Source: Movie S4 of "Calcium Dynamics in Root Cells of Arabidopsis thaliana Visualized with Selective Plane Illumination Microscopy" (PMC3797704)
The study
The authors built a light-sheet microscope (SPIM) that records two colour channels at once, and test whether it can follow calcium in living Arabidopsis roots, from single cells to the whole root tip, using the FRET sensor Cameleon YC3.6.

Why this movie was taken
It is the glutamate test on a primary root tip of a 12–14 day-old seedling expressing nuclear-localized Cameleon (NLS-YC3.6), so the spots are nuclei. The root hangs vertically in imaging solution; L-glutamate (L-Glu) is added at one corner of the chamber to a final 1 mM. The caption describes FRET ratio images (cpVenus/CFP; higher ratio means more calcium), shown in false colour; no colour scale is printed, so it is unsure how far brightness also reflects sensor signal. Single panel, single optical plane. Playback is given as 4 times real time; the frame interval is not stated (typically 2–10 images per second for a single plane). No clock or scale bar; the root is roughly 100 µm across.

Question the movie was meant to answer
Does nuclear calcium in root tip cells change after L-Glu is added, and if so when, where, and how alike are individual nuclei?

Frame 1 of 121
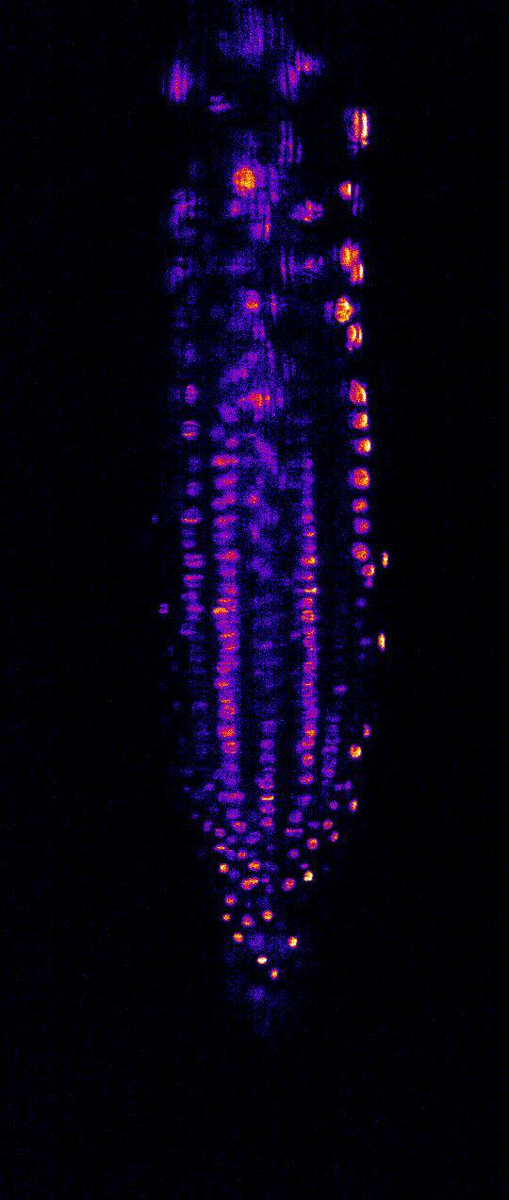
This is a growing Arabidopsis root tip, seen through its nuclei. At the bottom, root cap nuclei lie scattered over the stem cell niche. Above them the meristem stacks short, dividing cells into files, so its nuclei sit close together; two strong files flank the stele, probably endodermis or inner cortex. Further up, nuclei become larger and more widely spaced as cells stop dividing and elongate.

Root cells normally keep free calcium near 100 nM by pumping it out of the cytosol into the wall, vacuole and ER. In other work, external glutamate depolarizes root cells and opens calcium-permeable channels, with glutamate receptor-like (GLR) proteins implicated. Nuclear calcium usually follows the cytosolic rise, through nuclear pores or release from the nuclear envelope. Calcium binding to NLS-YC3.6 folds the sensor and increases FRET to cpVenus, so each nucleus reports for its own cell. The experiment asks which cells respond to L-Glu, and in what order.

For now the root is probably at rest: most meristem nuclei are dim, with no zone lit as a whole. The brighter cap nuclei and one epidermal flank may hold more calcium, but uneven expression or illumination could also explain them, so each nucleus's later change matters more than its starting brightness.

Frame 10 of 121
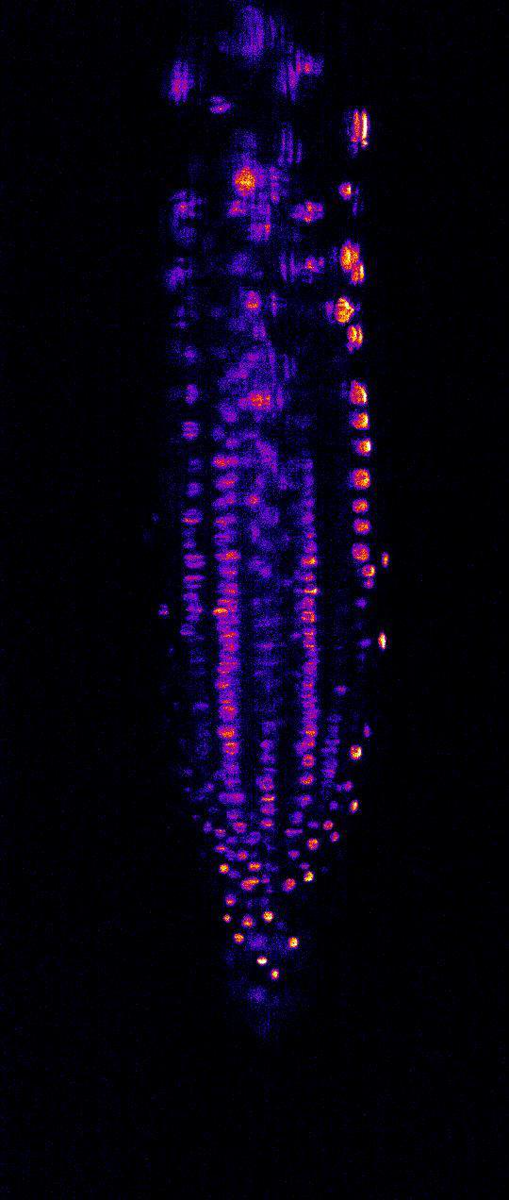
The root stays at rest: no nucleus, file or zone shows a calcium rise that stands out from frame-to-frame flicker. The meristem files, the stele and the larger nuclei of the elongating cells all hold their starting levels, which fits pumps balancing a small, steady calcium leak in each cell. L-Glu has probably not yet reached the root at an effective dose, since it must mix and diffuse across the chamber from one corner. A lag between the receptors and the nucleus is also possible, and the movie does not mark when it was added.

The bright epidermal flank and cap nuclei are just as constant, so they are not caught in mid-transient. That makes lasting differences in sensor expression or illumination a likelier cause, though a steadily higher resting calcium is not excluded. This flat stretch gives each nucleus its own baseline for judging a later response.

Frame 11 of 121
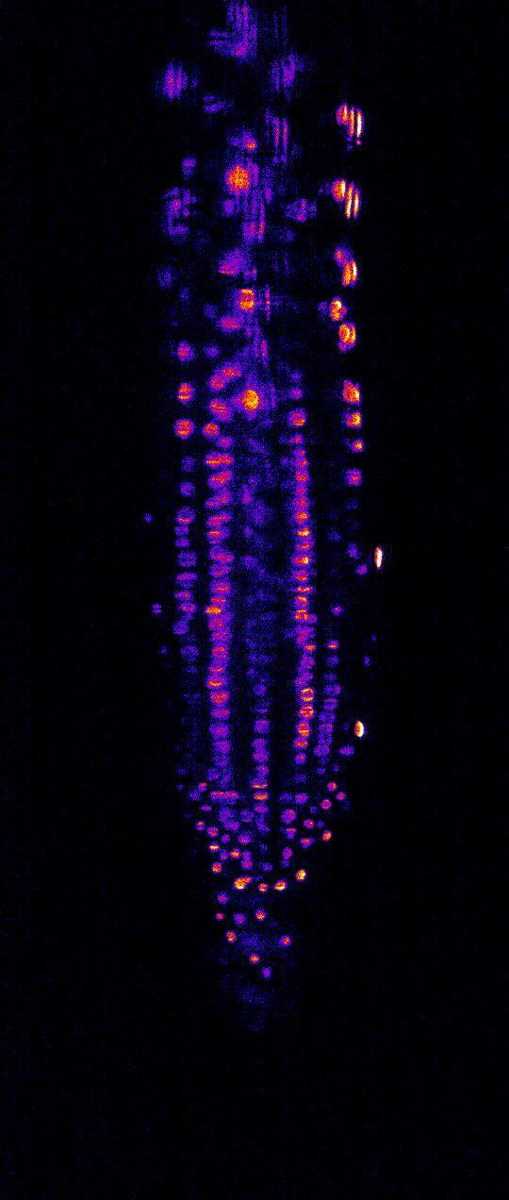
The root has been nudged sideways and probably in depth, so the light sheet now cuts a slightly different set of cells. All the files shift together by about half a nucleus width. Several nuclei low in the bright epidermal file fade almost to nothing, while rounder, sharper nuclei appear in the upper cortical files and in the nearer stele-flanking file. Nuclei leaving and entering the plane explain this better than calcium falling in some cells and rising in their neighbours within one frame. The jolt probably comes from L-Glu being added: the study's eATP movie, of what appears to be the same root, also shows a smaller one-frame jolt at frame 11. This movie does not mark the addition itself.

Adding liquid can by itself raise cytosolic calcium in root tips in other work (PMC7570281), but no coherent rise is visible yet. The flat stretch before this no longer gives every nucleus its baseline unless the root returns to its earlier plane. Nuclei fading as they leave the plane also suggests that brightness partly reflects sensor signal, not calcium alone.

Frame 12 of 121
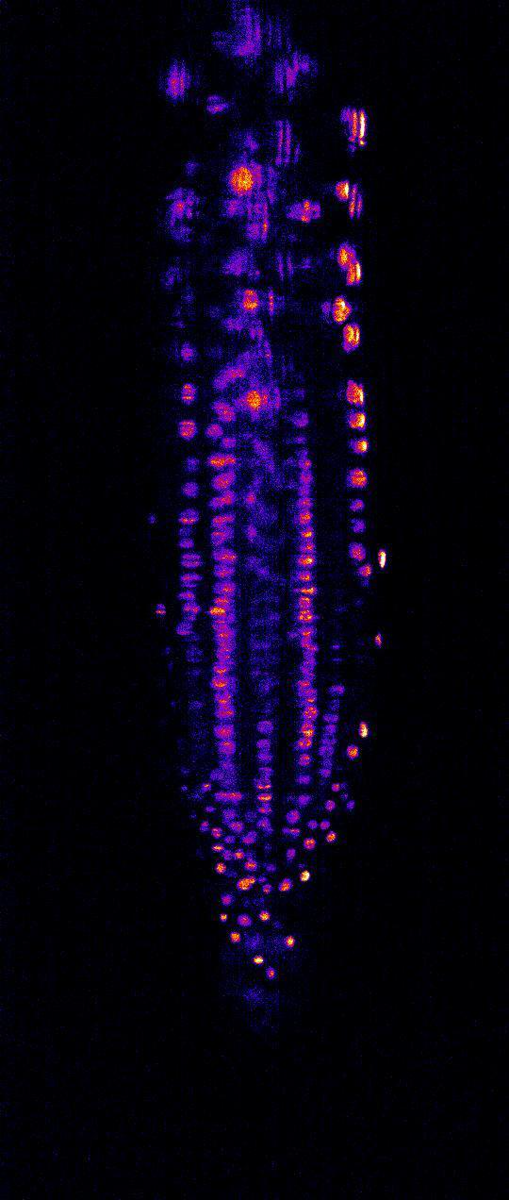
The root is still moving through the light sheet and has swung more than half of the way back toward its earlier plane. The lower nuclei of the epidermal file, which faded a frame ago, are round and distinct again, while nuclei in the upper part of the short file just inside them drop out. In the stele-flanking file on that side, the nuclei with sharp rims blur. Gain in one file with loss in its neighbour fits different cells being sectioned, and so quick a recovery supports the earlier view that the epidermal fading was not a fall in calcium.

A few outermost nuclei low on the same flank, probably lateral root cap or epidermis, also brighten. They had nearly vanished in the jolt and are still dimmer than before it, so they are probably re-entering the plane rather than responding early to L-Glu, although surface cells should meet it first. The elongating cells and the stele show no shared rise, so a calcium response is not yet established, and baselines must wait until the root settles.

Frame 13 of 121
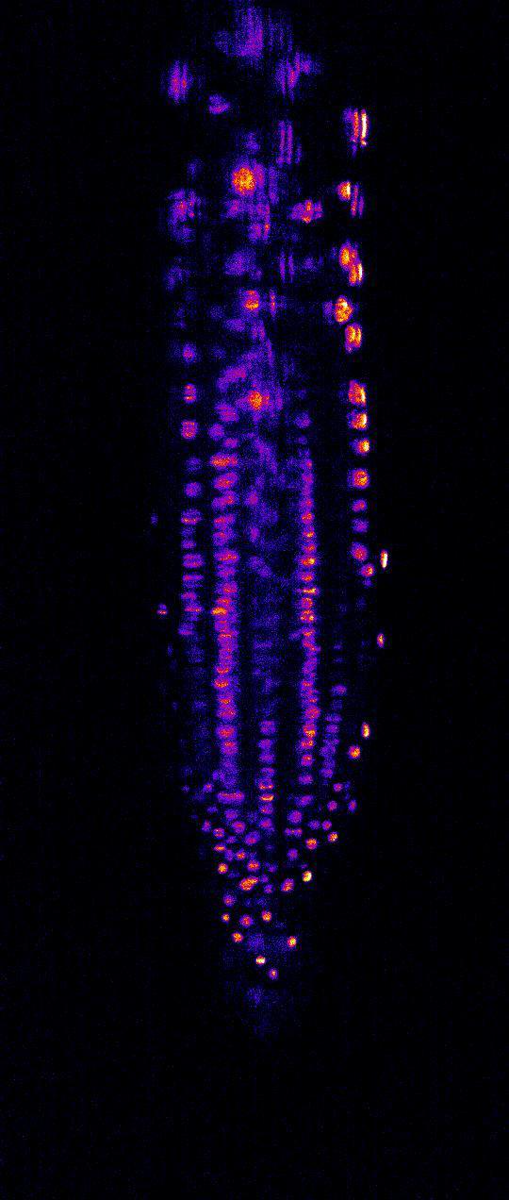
The root is settling, and its cells still show no calcium response. Every file drifts together by only a fraction of a nucleus width, and nearly all the same nuclei stay in the plane, including the lower epidermal ones that came back a frame ago. The meristem files, stele and elongating cells keep their levels to within flicker.

The outermost nuclei low on the flank go on changing, but only toward the levels they had before the jolt: those that had faded brighten further, and one that had flared dims. Opposite changes with a shared end point favour movement over an early L-Glu response at the surface. If the jolt was the addition, L-Glu has probably not yet reached an effective dose at the root, or the signal has not yet passed from the plasma membrane to the nuclei. If the root stays this still, these levels can begin the new baseline for each nucleus.

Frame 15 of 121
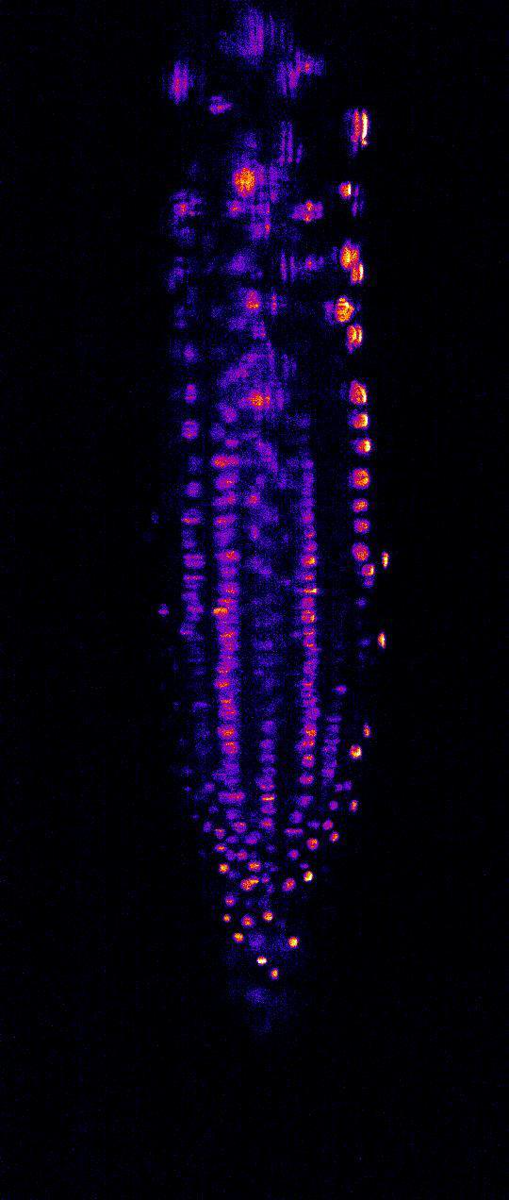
The root tip cells still show no shared calcium rise: the cap, stele, elongating cells and bright epidermal file are at the levels they held before the jolt, so influx and pumping probably remain balanced. The root itself has almost stopped, with all files back in their old positions. The top nuclei of the nearer stele-flanking file and some in the outer file on the opposite flank fade a little, because they had brightened when the jolt brought them into the light sheet and are now leaving it.

Low on the bright flank, one of the outermost nuclei dims while its close neighbour brightens, both moving toward their earlier levels. This further weakens the idea of an early L-Glu response there. The return also shows that the movement left no lasting calcium change in these nuclei, and it restores the flat opening stretch as a baseline for most of them.

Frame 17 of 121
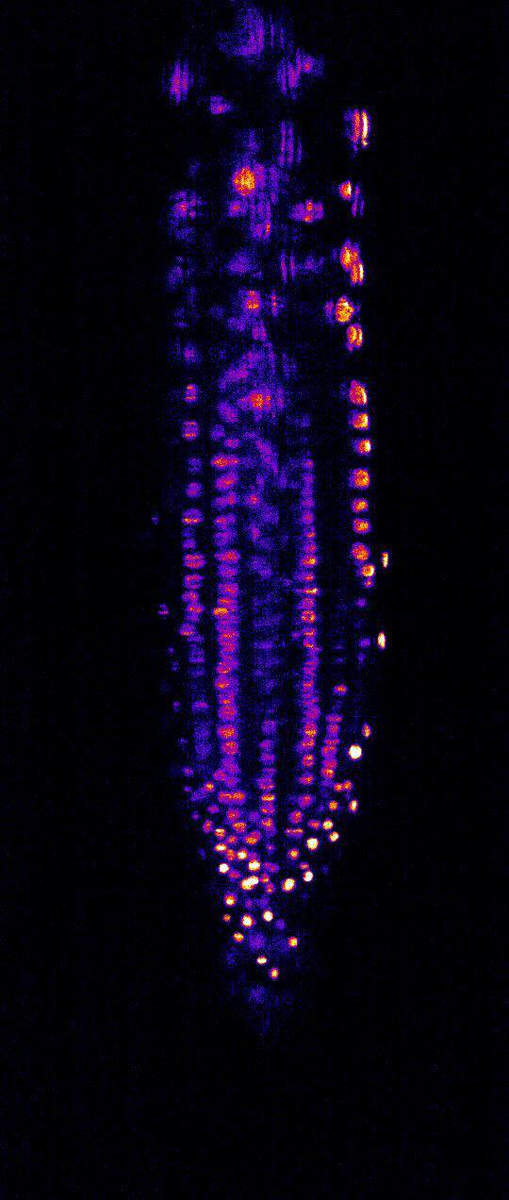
The root tip's first clear calcium response has begun, in the root cap and the cells around the stem cell niche. Over two frames the displayed signal of the cap nuclei doubles on average, in the same nuclei and the same arrangement, which sectioning by the light sheet cannot easily explain. One outer nucleus low on the bright flank, probably lateral root cap, jumps almost at once to the display ceiling; its brightening before this had only brought it back to its level before the jolt, so the onset falls within these two frames. The lower part of the short file just inside that flank follows, so the rise is reaching meristem cells.

L-Glu has probably reached an effective dose here, opening calcium channels, possibly GLRs, faster than pumps can clear the influx. A response to the movement alone is less likely: in the study's eATP movie, the same root was jolted more gently and showed no rise for more than 15 frames. The elongating cells, the stele and the upper epidermal file stay near baseline, as do most of the lowest cap nuclei, so exposure alone may not set the order. Differences in sensitivity or cell-to-cell spread could contribute.

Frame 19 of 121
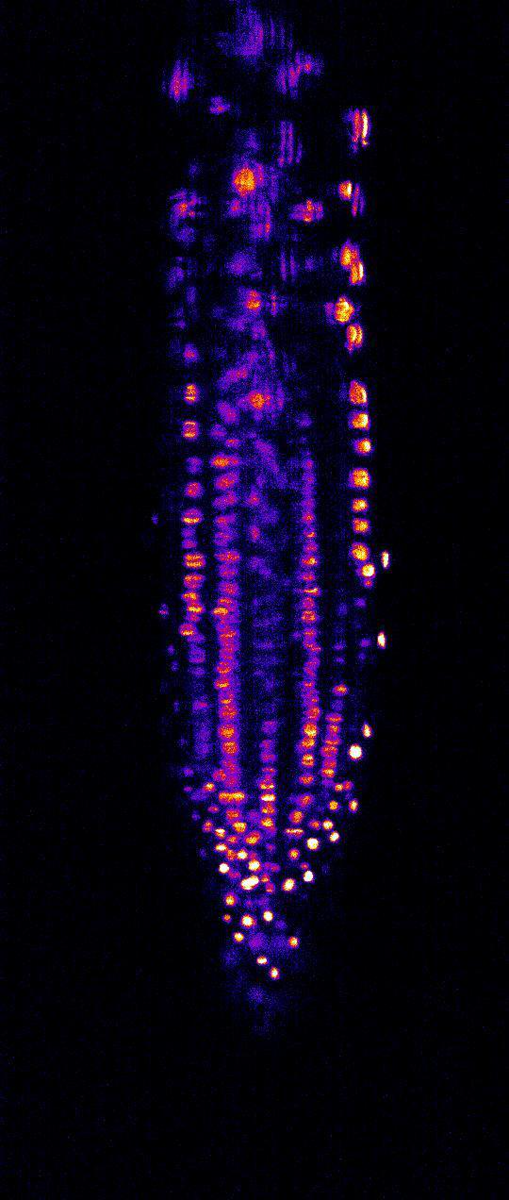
The calcium rise is spreading from the cap into the meristem, and it climbs gradually there instead of jumping as in the first lateral root cap nucleus. The same nuclei brighten in place over both frames: the lower parts of both stele-flanking files, the short file beside one of them, and the column just above the stem cell niche. The outer file on the flank opposite the epidermal one also rises, well above the tip, and the lower epidermal nuclei brighten clearly, some to the display ceiling.

The long meristematic stretch of that outer file rises almost together, while the inner file beside it barely moves, so a single wave moving cell to cell from the cap seems less likely. L-Glu probably reaches surface layers directly from the solution and inner ones by slower diffusion in the walls; in leaves, diffusing amino acids open a GLR channel as they pass (PMC9586480). Signalling between cells could add to it. Stele and large elongating-zone nuclei barely change, so they may be less exposed or less responsive. Many cap nuclei are at the display ceiling, which would hide any further rise.

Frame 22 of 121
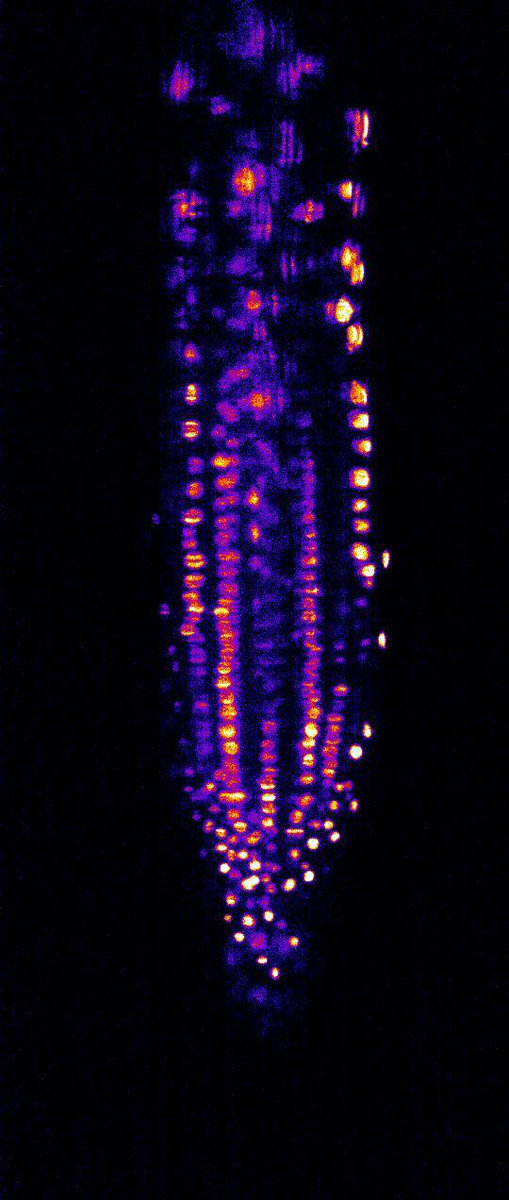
The calcium rise is still climbing through the meristem and has reached a few cells inside the stele. The root is almost still, and the same nuclei brighten a little with each frame. At the lowest ends of the two stele-flanking files the gain is about equal; higher up, the file farther from the epidermal flank clearly leads its partner. The outer file beyond it and the lower epidermal nuclei also rise, and the first outer and epidermal nuclei of the elongating zone begin to follow. Such a smooth ramp suggests calcium entry only modestly exceeding removal, perhaps as local L-Glu keeps rising.

Two nuclei high in the stele about double within these three frames, while most of their neighbours remain dim. This qualifies the last note: some stele cells do respond. Their isolation argues against a uniform inward front, and probably reflects differences in sensitivity or in sensor level. The large inner nuclei of the elongating zone change little. Most bright cap nuclei stay near the display ceiling, with no clear shared recovery, so calcium there has probably not yet been pumped back down.

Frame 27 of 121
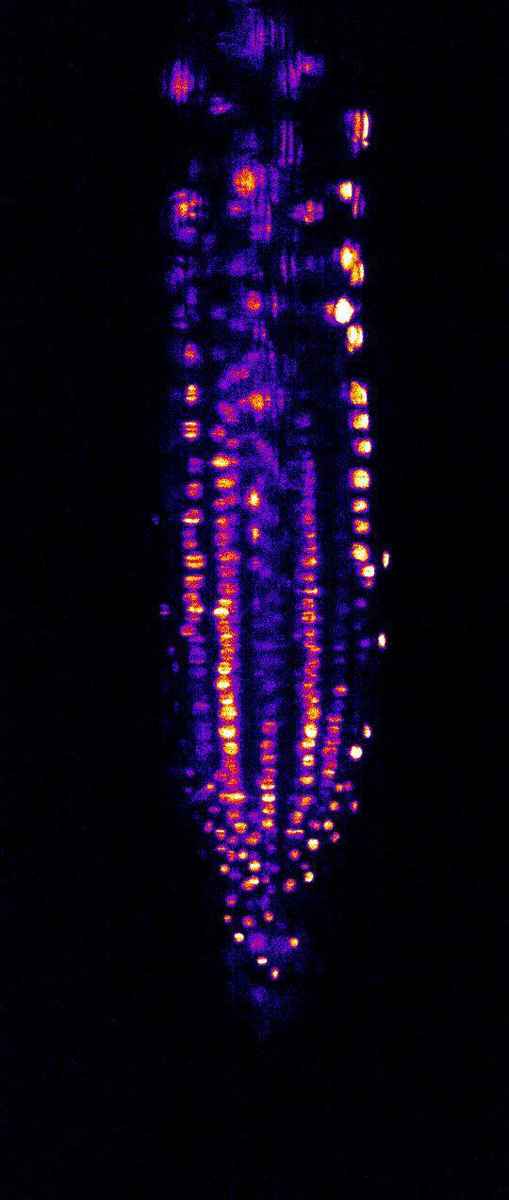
The root cap cells have begun to recover while calcium in the meristem is near its peak. Many cap nuclei at the display ceiling dim step by step, in place and with outlines intact, whereas the stele-flanking files stay bright. Loss of focus or bleaching would hardly follow this pattern. Falling calcium means removal now exceeds entry, probably through Ca²⁺-ATPases and Ca²⁺/H⁺ exchangers. If L-Glu is still present, as expected, its channels are probably also desensitizing, as other work on roots suggests.

The cap, which rose early, also falls first, so timing follows local onset. The lateral root cap nucleus that jumped first is an exception: it stays at the ceiling, so either its calcium lasts longer or its decline is hidden there. In the farther stele-flanking file, the gain now lies higher up while the lower part levels off. One stele nucleus and some upper epidermal nuclei also brighten modestly, suggesting the response is still moving shootward; most large inner nuclei stay unchanged.

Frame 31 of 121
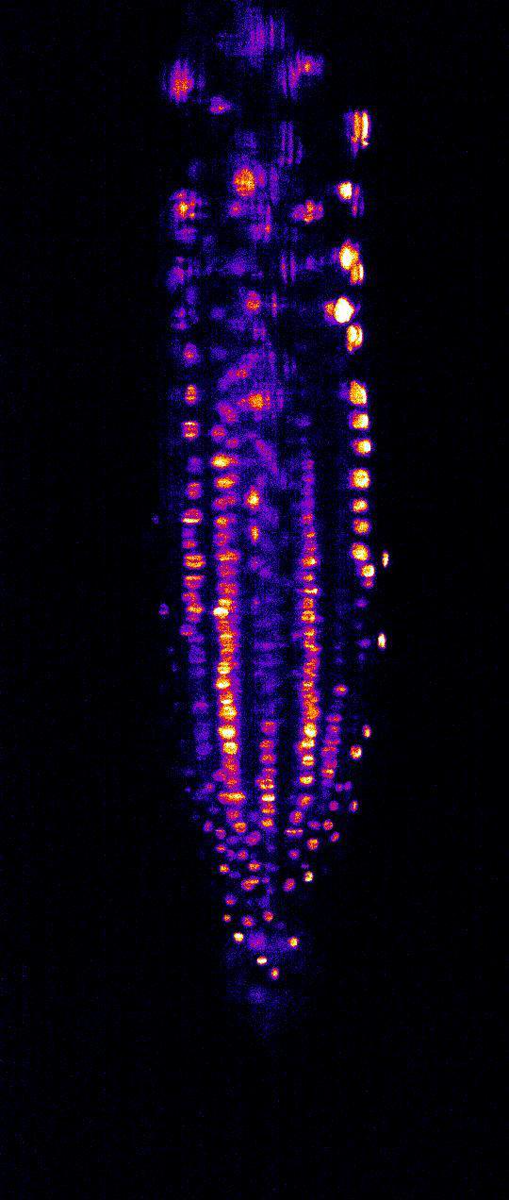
Calcium is now recovering at the tip and surface while it is still rising farther up the root. The lateral root cap nucleus that jumped first leaves the display ceiling and dims with each frame, so it is no lasting exception to the early-on, early-off pattern; the ceiling may have hidden the start of its decline. Cap nuclei between it and the stem cell niche keep fading, the short meristem file just inside that flank weakens along its length, the column above the niche begins to dim, and the meristematic part of the outer file on the opposite flank also declines.

All these nuclei dim in place, so each cell is probably removing calcium faster than it enters. Both stele-flanking files stay bright, and the middle of the nearer one is still climbing. Their later onset, slower local L-Glu exposure or weaker pumping could explain the delay. In the elongating zone the outer nuclei keep brightening, including the most shootward ones opposite the epidermal flank, so the response is still moving away from the tip; most large inner nuclei there change much less. The brightest of the lowest cap nuclei barely change, so saturation or sensor level may hide their response.

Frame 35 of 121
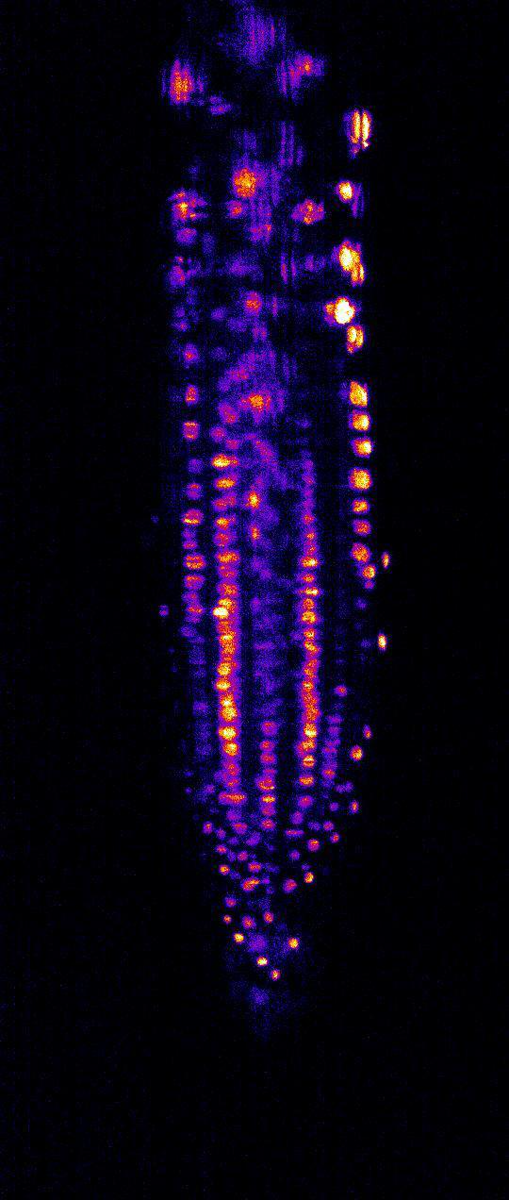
Calcium recovery has now moved from the cap into the lower meristem and along the surface layers. The column above the stem cell niche dims gradually along its length, and the lowest nuclei of both stele-flanking files fade as well. The short file inside the epidermal flank keeps falling, and the meristematic outer file on the opposite flank and the lower epidermal nuclei fall faster than the inner files at the same height. Recovery therefore runs from the tip shootward, and also from the outside in.

The decline is smooth, and the nuclei stay in place. At the same time, the most shootward outer nuclei in the elongating zone go on brightening, so the rise has not yet finished there; this also argues against uniform bleaching. Each cell is probably pumping out calcium while its entry weakens, each on its own delay from onset. If L-Glu is still present, as expected, channel desensitization would explain recovery better than loss of the stimulus, though the movie cannot show this directly. Neighbouring nuclei in the stele-flanking files still differ in brightness, which may reflect sensor level as well as calcium.

